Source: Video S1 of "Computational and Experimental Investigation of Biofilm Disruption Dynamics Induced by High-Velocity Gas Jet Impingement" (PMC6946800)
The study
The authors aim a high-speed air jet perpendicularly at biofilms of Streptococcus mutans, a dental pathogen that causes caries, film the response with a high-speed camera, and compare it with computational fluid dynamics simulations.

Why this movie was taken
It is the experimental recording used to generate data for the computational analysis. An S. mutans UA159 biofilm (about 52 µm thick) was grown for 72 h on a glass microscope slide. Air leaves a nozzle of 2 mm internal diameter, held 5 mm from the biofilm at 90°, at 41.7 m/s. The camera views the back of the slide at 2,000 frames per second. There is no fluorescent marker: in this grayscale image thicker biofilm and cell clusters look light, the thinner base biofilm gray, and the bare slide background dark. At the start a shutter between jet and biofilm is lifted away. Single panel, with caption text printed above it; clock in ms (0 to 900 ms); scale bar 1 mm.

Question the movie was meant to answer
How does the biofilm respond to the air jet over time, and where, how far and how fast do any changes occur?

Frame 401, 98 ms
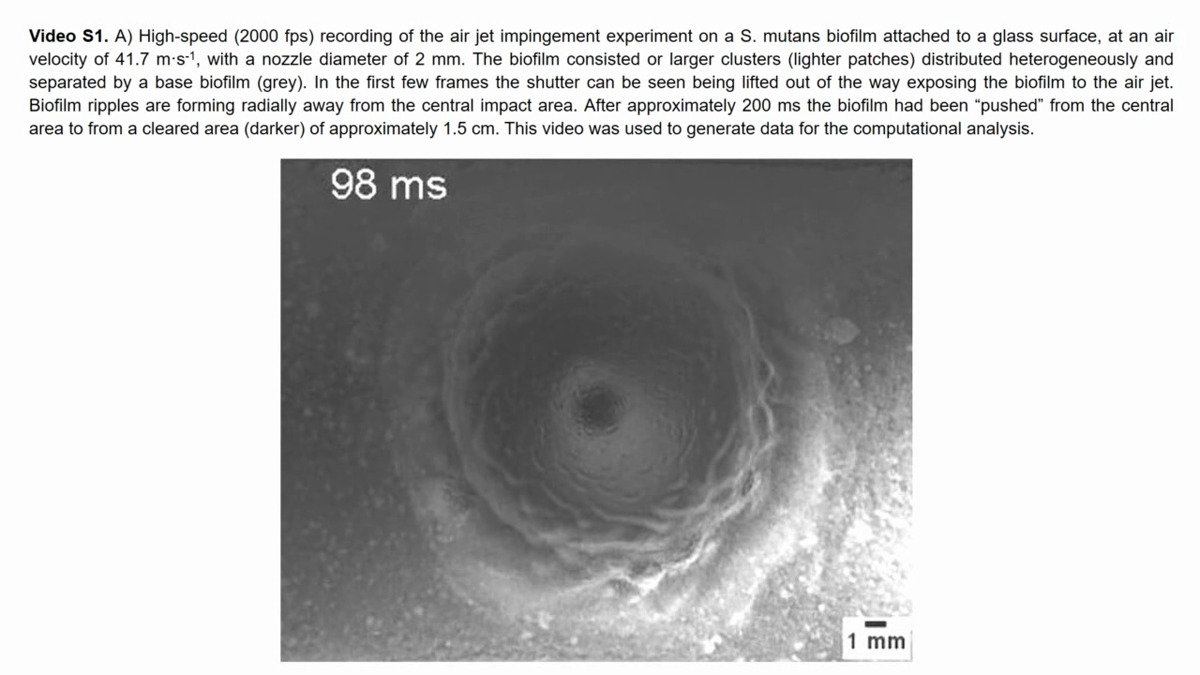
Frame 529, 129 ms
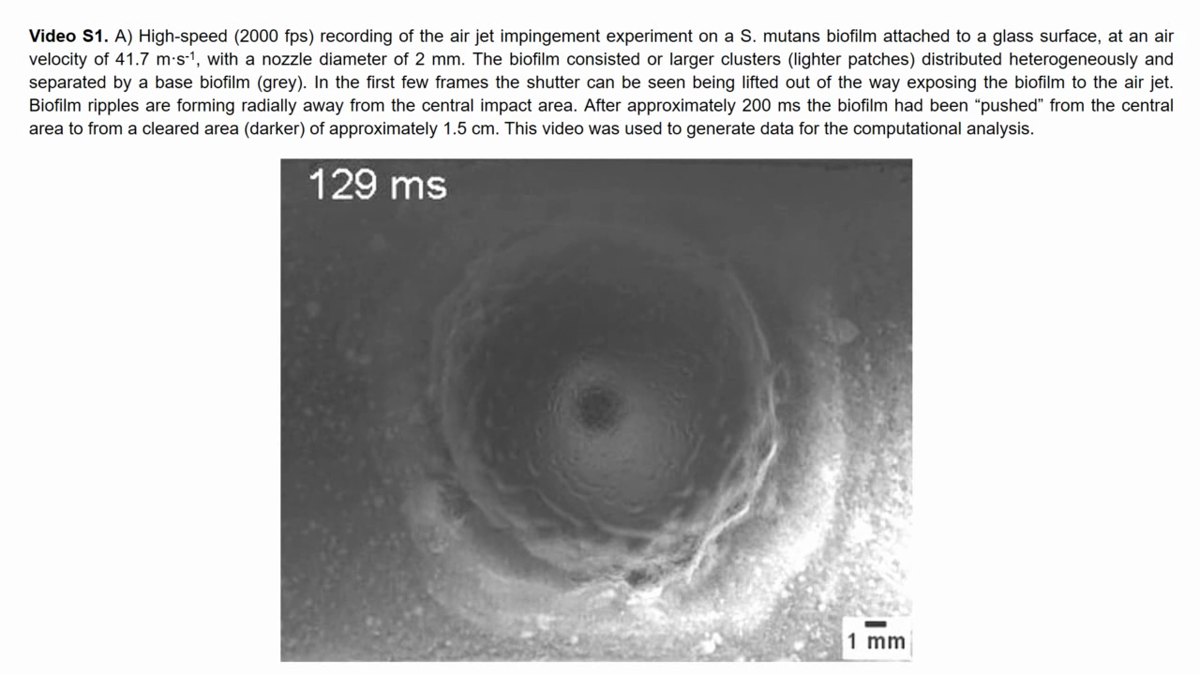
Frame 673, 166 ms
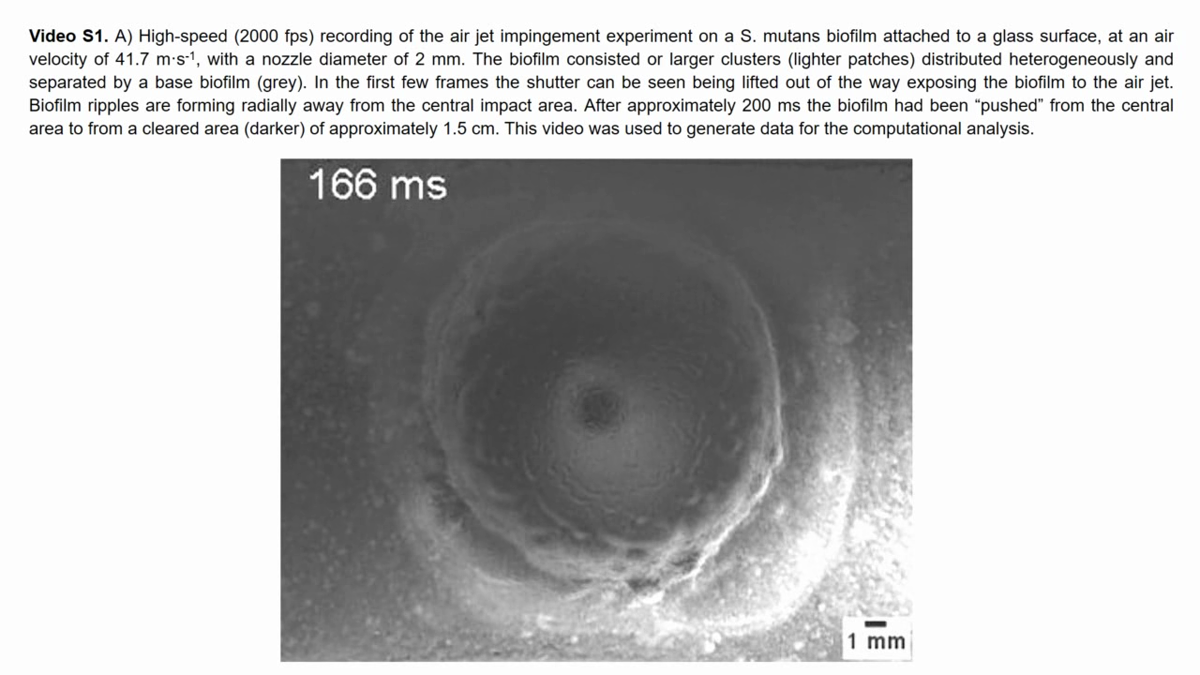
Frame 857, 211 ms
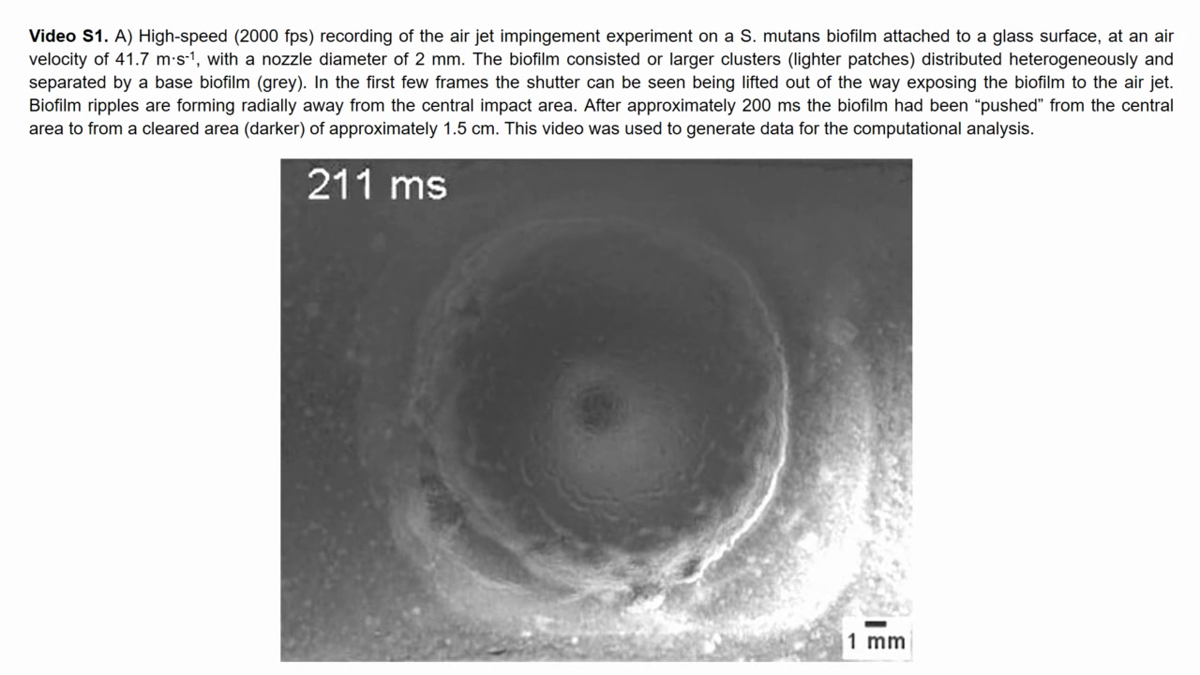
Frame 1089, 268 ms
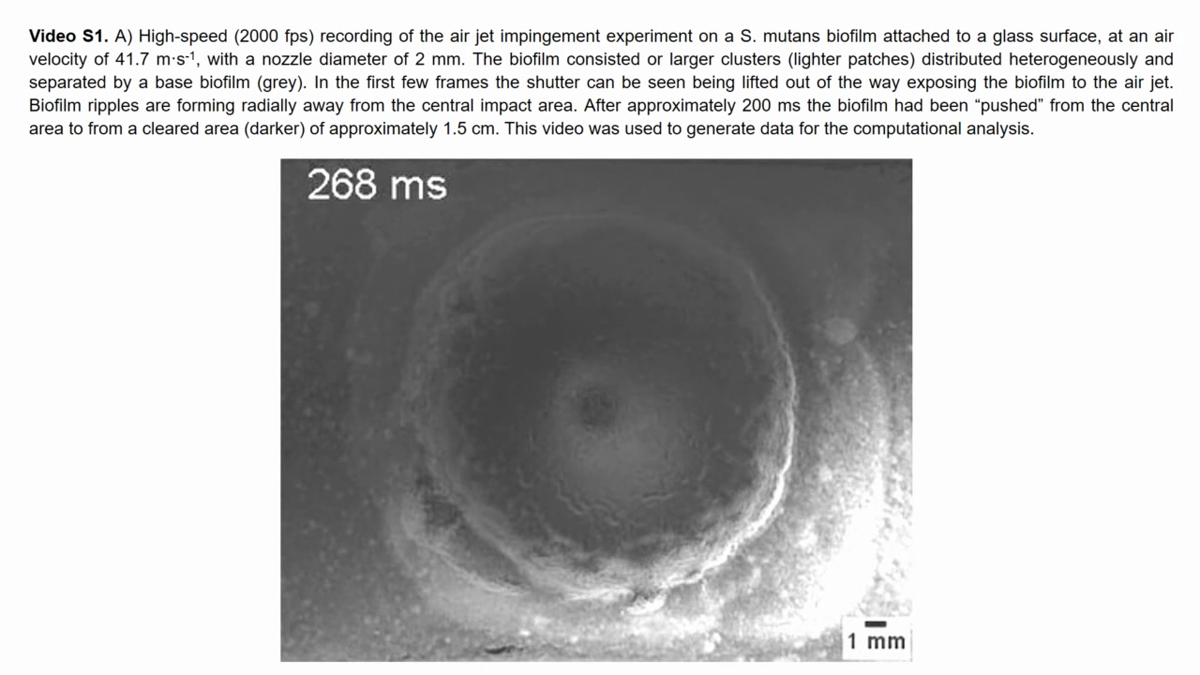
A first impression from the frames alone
A smooth pale wave passes over anchored clusters, which fade and then reappear in place. Frames: the pale band widens from about 98 ms, overlaps the 12 mm cluster by 166 ms and blurs it most near 190 ms. The cluster regains contrast by about 250 ms without shifting, and nearby granules also become sharp again. Inference: two layers move separately, a mobile layer of liquid or weak matrix and a basal layer still bonded to glass. Loss of granular texture therefore does not prove that attached cells moved, so an early 'disturbed radius' read from texture may partly record the mobile layer. A single-phase biofilm model might then fit the motion of expelled fluid.

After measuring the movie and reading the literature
Pale film passes over bacterial grains still attached
After an air jet hits a dental biofilm, a pale band spreads outward over grains of biofilm that fade while it passes and mostly stay in their places on the glass, although the recording cannot show whether that band is free liquid or liquefied biofilm.

Two limits come first. Nothing in this movie separates layers in depth or identifies the pale material, and a test of the most attractive consequence, that the published front outruns real detachment, came out mostly against it.

What the first reader saw is there. An air jet pushes Streptococcus mutans biofilm outwards, and beyond the rim a smooth pale band continues to spread. A cluster 13.5 mm from impact loses 42% of its contrast by 190 ms, regains most by 268 ms, and stays within 0.55 pixel (0.03 mm) throughout. The cluster itself hardly changes; its surround brightens to match it. Contrast dips again slightly near 350 ms.

Ordinary grains say the same, with exceptions. On the right, 60 of 84 grains faded below 60%, 47 of those 60 recovered, and 75 of 84 were in place at the end. On the left, 13 of 18 faded and only 3 of 13 recovered, although 16 of 18 were in place. Farther out on the left, where the front did not arrive, 0 of 9 faded. In the cleared centre the same kind of measure falls to zero, so it can detect removal. Kymographs show the front sliding across fixed streaks.

So loss of texture does not by itself prove that attached grains moved. This is shown for the counted regions of one recording. That a loose film lies over a bonded layer is the likeliest reading but an inference. Retained rinse liquid is possible, since the Methods mention a gentle rinse and no blotting; liquefied matrix is as possible; and one fluid that sticks to the glass, as in the authors' model, could also leave wall grains still. A travelling surface wave was not tested separately.

I then asked whether the early 'displacement' records only mobile material. The paper plots about 12.5 mm at 20 ms. Many lower-half grains at 9-12 mm are unmoved then, but measuring front and grains in the same sectors leaves a gap of 0-1 mm at 20 ms and at most 1.5 mm by 45 ms. Among grains already swept, 31 of 84 were unmoved at 20 ms and 68 of 149 at 45 ms. Some grains do outlast the ripples, but the published front is not shown to be misleading.

The paper does not describe this, although Figs 1 and S2 show the cluster. Firm bases under loose biofilm are known, as is biofilm made to flow by microsprays. This is a modest new case of a known kind.

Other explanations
1. Elastic strain and return: cluster offset at most 0.55 px while the band passes; about 3%.
2. Single fluid with no-slip wall: the authors' model has no slip at the glass, so wall-bound grains could stay while fluid above moves. This needs no second material; not excluded, about 25-30%.
3. Surface wave or light redirection with no net transport: would also brighten the surround and fade grains. Against: the front advances for over 400 ms and the left stays faded afterwards. Not tested directly; about 15-20%.
4. The 13.5 mm mark on the back of the slide: it shows in front of the shutter at 0 ms (correlation 0.79), but nearby granules do too (0.71). Unresolved for this mark; the granule counts do not need it.
5. Compression: static blocks could hold old texture, but grains in the cleared zone vanish normally; under 5%.
6. Picking the minimum exaggerates dips: the uncrossed grains gave 0 of 9, a small control.

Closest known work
Nearest opened: PMC7889892: Chlorella biofilms lose a loose top while firmly attached basal cells stay, and it cites bacterial papers with compact basal layers. Same: weak top, firm base. Differs: alga, slow flow cell, no passing band.
PMC7441732 (opened): microsprays remove part of an S. mutans biofilm and make the rest flow, citing Fabbri 2016 and 2017. Same device class and species in the cited work; it does not, in the passages read, describe grains fixed under a moving film.
PMC6946800 (source, opened): same movie; ripples and liquefaction, not the fixed grains.
Fabbri 2016/2017 did not come up in my searches and are unread; they could contain this. PMC5389662, PMC9544383 and PMC3856045 were seen in search only.
Left as new: direct counts of grains that fade and persist at fixed positions under the band.

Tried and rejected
My first draft claimed the front runs up to 3 mm ahead of uprooting. That compared the paper's eight-direction average (Fig 4) with lower-half granules. Matching sectors and using one front measure cut it to 0-1 mm at 20 ms, so it is withdrawn. My front uses a strict brightness threshold and may lag the authors' visual front; the upper half is behind the shutter at the start and could not be tested.
Also rejected: elastic return; strong blurring of the cluster; full recovery everywhere; the lower-left cluster at 8.8 mm as a lasting anchor (deforms after about 20 ms, unrecognisable by about 60 ms). Threshold front at +5 degrees was unusable. A check was cut off and redone as a check. The 8 ms granule reference was replaced by 0-2 ms. A rough volume estimate in the draft was dropped as untested.

